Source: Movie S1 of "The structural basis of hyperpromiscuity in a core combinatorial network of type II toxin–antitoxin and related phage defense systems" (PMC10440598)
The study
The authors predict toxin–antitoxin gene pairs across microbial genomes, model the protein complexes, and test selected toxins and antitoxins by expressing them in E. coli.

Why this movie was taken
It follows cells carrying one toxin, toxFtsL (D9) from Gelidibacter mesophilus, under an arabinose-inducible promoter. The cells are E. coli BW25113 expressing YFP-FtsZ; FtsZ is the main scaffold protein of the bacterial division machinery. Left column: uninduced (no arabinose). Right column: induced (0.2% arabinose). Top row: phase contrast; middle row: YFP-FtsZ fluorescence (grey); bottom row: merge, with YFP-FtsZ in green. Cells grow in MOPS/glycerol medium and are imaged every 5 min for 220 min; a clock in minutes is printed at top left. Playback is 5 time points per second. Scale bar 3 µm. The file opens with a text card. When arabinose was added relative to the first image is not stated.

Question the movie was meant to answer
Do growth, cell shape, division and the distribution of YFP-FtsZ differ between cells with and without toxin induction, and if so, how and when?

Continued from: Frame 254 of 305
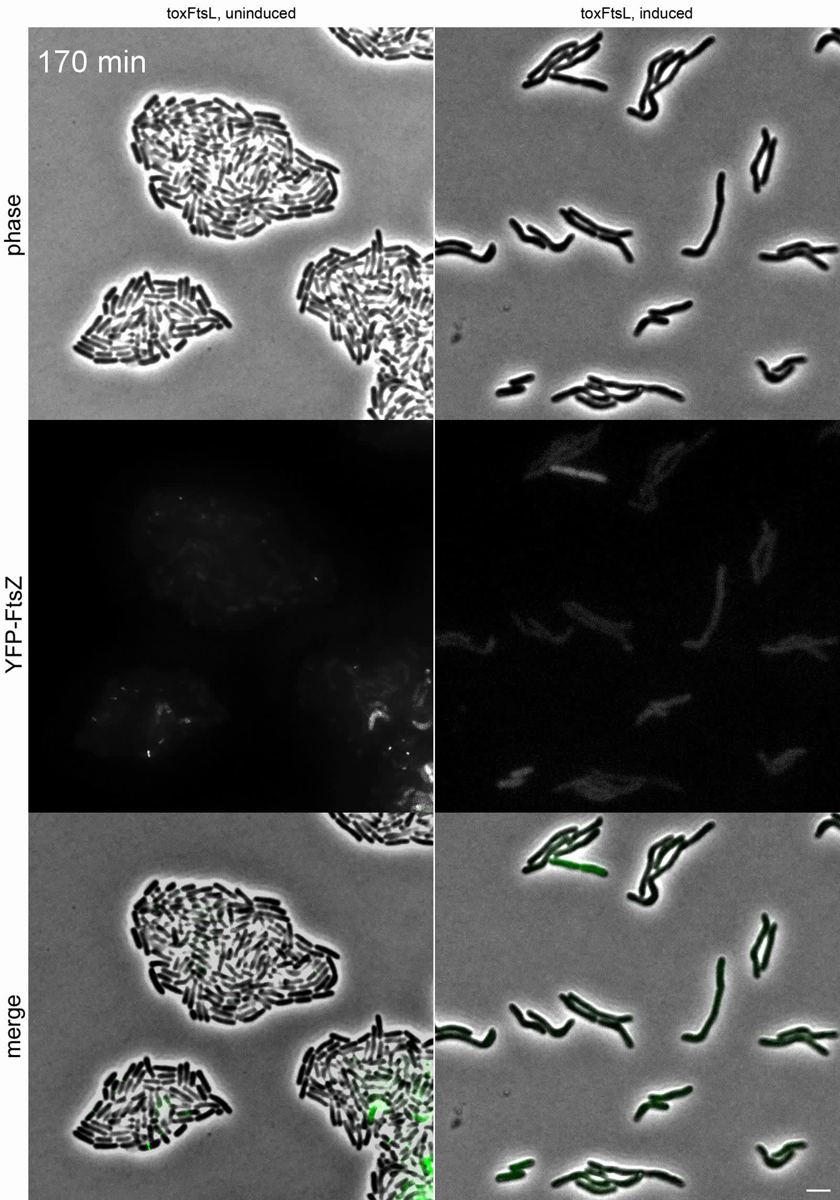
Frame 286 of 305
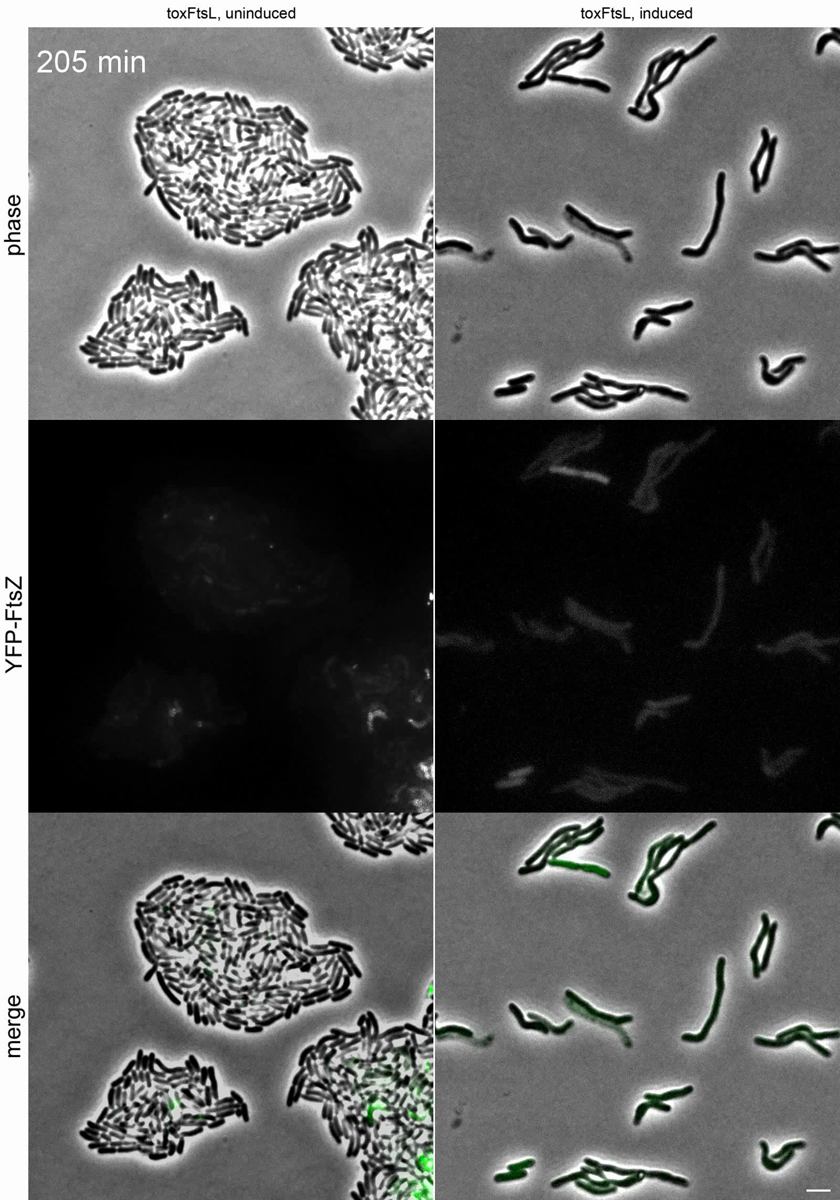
Some growth-arrested induced cells now lose envelope integrity. In the long touching cells just left of centre, a broad, grey bulge pushes out from the side of one half at 185 min and fills with YFP-FtsZ, probably cytoplasm entering a membrane protrusion through a weak wall. By 190 min the bulge has gone and the lower cell is paling, and by 195 min it is a ghost. Its two halves, divided by a narrow pale gap since about 75 min, fade together, so they probably still shared cytoplasm through an unfinished septum.

The lower cell of the left-edge group, with its hooked end, is phase-dark at 190 min and a pale, clumpy remnant by 195 min. Phase darkness reflects dense cytoplasm, so both cells have probably lysed and leaked much of their contents.

Lysis comes late and hits a minority; the rest stay dark, hardly grow, and keep YFP-FtsZ mostly diffuse, with no lasting ring in the bright trio cell. In other work, E. coli treated with a division-blocking β-lactam bulges and then lyses as wall defects grow (PMC8372035). The bulge here lies along the side of a cell half, away from the gap, which fits general wall weakness; the left-edge cell shows no obvious bulge.

Uninduced colonies expand only slightly and rearrange at their margins, with few sharp FtsZ spots, so growth is slowing there too, but without obvious ghosts.

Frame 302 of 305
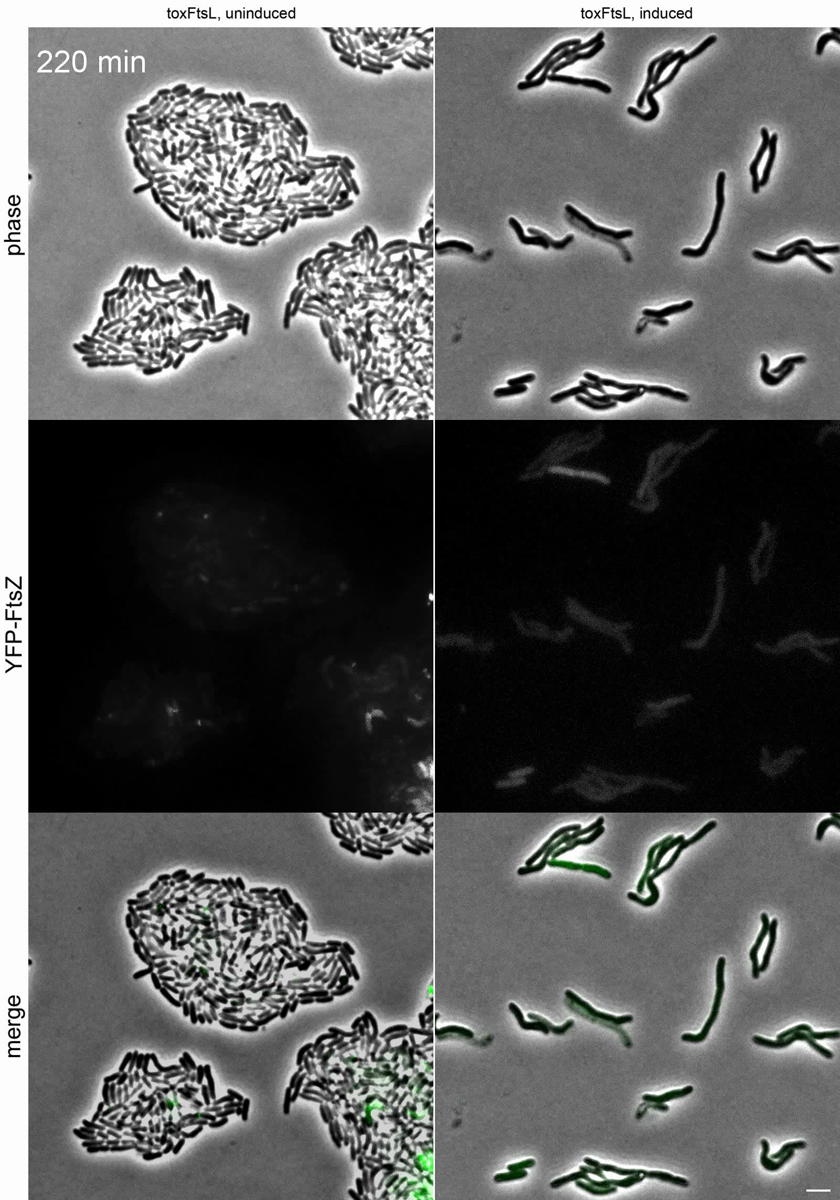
Another growth-arrested induced cell loses its dense cytoplasm: in the crossed pair below centre, the lower cell is still phase-dark at 210 min and is a pale, hollow ghost by 215 min, while its YFP-FtsZ signal falls by about 40%. That drop within one 5-min step fits sudden envelope rupture. Its sister, from the division near 110 min, stays dark, so lysis can follow a completed separation and strike one daughter alone, which favours general wall or membrane weakness over rupture at a failed septum. The earlier ghosts do not recover. Most other induced cells stay dark, hardly change in length and lack FtsZ rings; the short touching pair in the lower left is an exception, still lengthening very slowly.

Uninduced colonies still creep outward as short rods, with scattered FtsZ spots and a few bright, cell-sized signals.

Over the movie, toxFtsL induction is associated first with slower growth, dim or unsteady rings and delayed division, then with loss of rings, growth arrest and lysis in a minority. Most cells complete one division, which argues against a simple, complete block of FtsZ assembly or of septal synthesis. These images cannot identify the direct target.

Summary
FtsZ filaments gather into a ring at midcell and recruit the proteins that build the septum; after division, FtsZ disperses and is reused. Uninduced cells repeat this cycle about every 20-25 min at first: pairs at 5 min become roughly eight-cell microcolonies by 50 min and dense colonies of short rods by 100 min. Sharp bands become scarce by 160-170 min as the colonies crowd and expand more slowly.

With toxFtsL induced, cells grow at roughly half the uninduced rate until about 75 min (area doubling near 60 min against 30 min), slow sharply by 100 min and nearly stop after about 135 min. About 12 of 18 starting cells separate once: four already notched or constricting early, by about 45 min, most others at 55-75 min, the last near 110 min. Many form dim midcell bands first; one holds its band from 25 to 95 min. Bands vanish around separation and lasting rings are not rebuilt. One cell becomes an undivided filament, growing from 4 to nearly 15 µm. The brightest cell repeatedly gains and loses a ring, holding it at 25-65 and 90-135 min, without dividing. From 185 min a minority lyse, one after a side bulge.

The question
Yes, growth, shape, division and FtsZ distribution all differ, but the movie answers "how" only partly. Slower growth and delayed division are clear by 50 min (frame 131). Most induced cells then divide once (frames 131-182), so FtsZ can assemble and septa can close, though slowly. By 100 min (frame 182), uninduced colonies are dense with short rods and many FtsZ bands, whereas induced cells are few, mostly long and mostly diffuse in FtsZ. Growth is nearly arrested by 170 min (frame 254), with a bulge at 185 min and ghosts from 195 min. Onset is uncertain because the time of arabinose addition is unknown and induced signals are dim. Ring loss could be direct or follow failing growth. There is no arabinose-only control, so the molecular target remains open.

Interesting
1. The cell with the most YFP-FtsZ rebuilds rings repeatedly but never divides, and the bright short pair forms no clear ring, while dimmer neighbours form weak rings and divide once. High YFP-FtsZ may make rings less productive under the toxin, or these cells may have been impaired already. Confidence is low (three cells). Test: vary FtsZ levels alongside a tagged, functional toxin.

2. Ghosts keep some YFP signal: it drops by about 40% in the left-edge ghost and the one below centre, but remains along the bulged cell to 220 min. They may lose small solutes and part of the cytoplasm while retaining FtsZ; light from the touching neighbour or autofluorescence could add signal. Confidence is moderate for retention, low for the cause. Test: propidium iodide, a free cytoplasmic fluorescent protein and a strain without YFP.

3. The short touching pair gains only about 15% in area by 100 min but a further quarter by 220 min, while faster-growing cells stop and some lyse. Slow growth may protect against lysis, or this pair may make less toxin. Confidence is moderate for the slow growth, low for protection. Test: track many lineages, then remove arabinose and score regrowth.

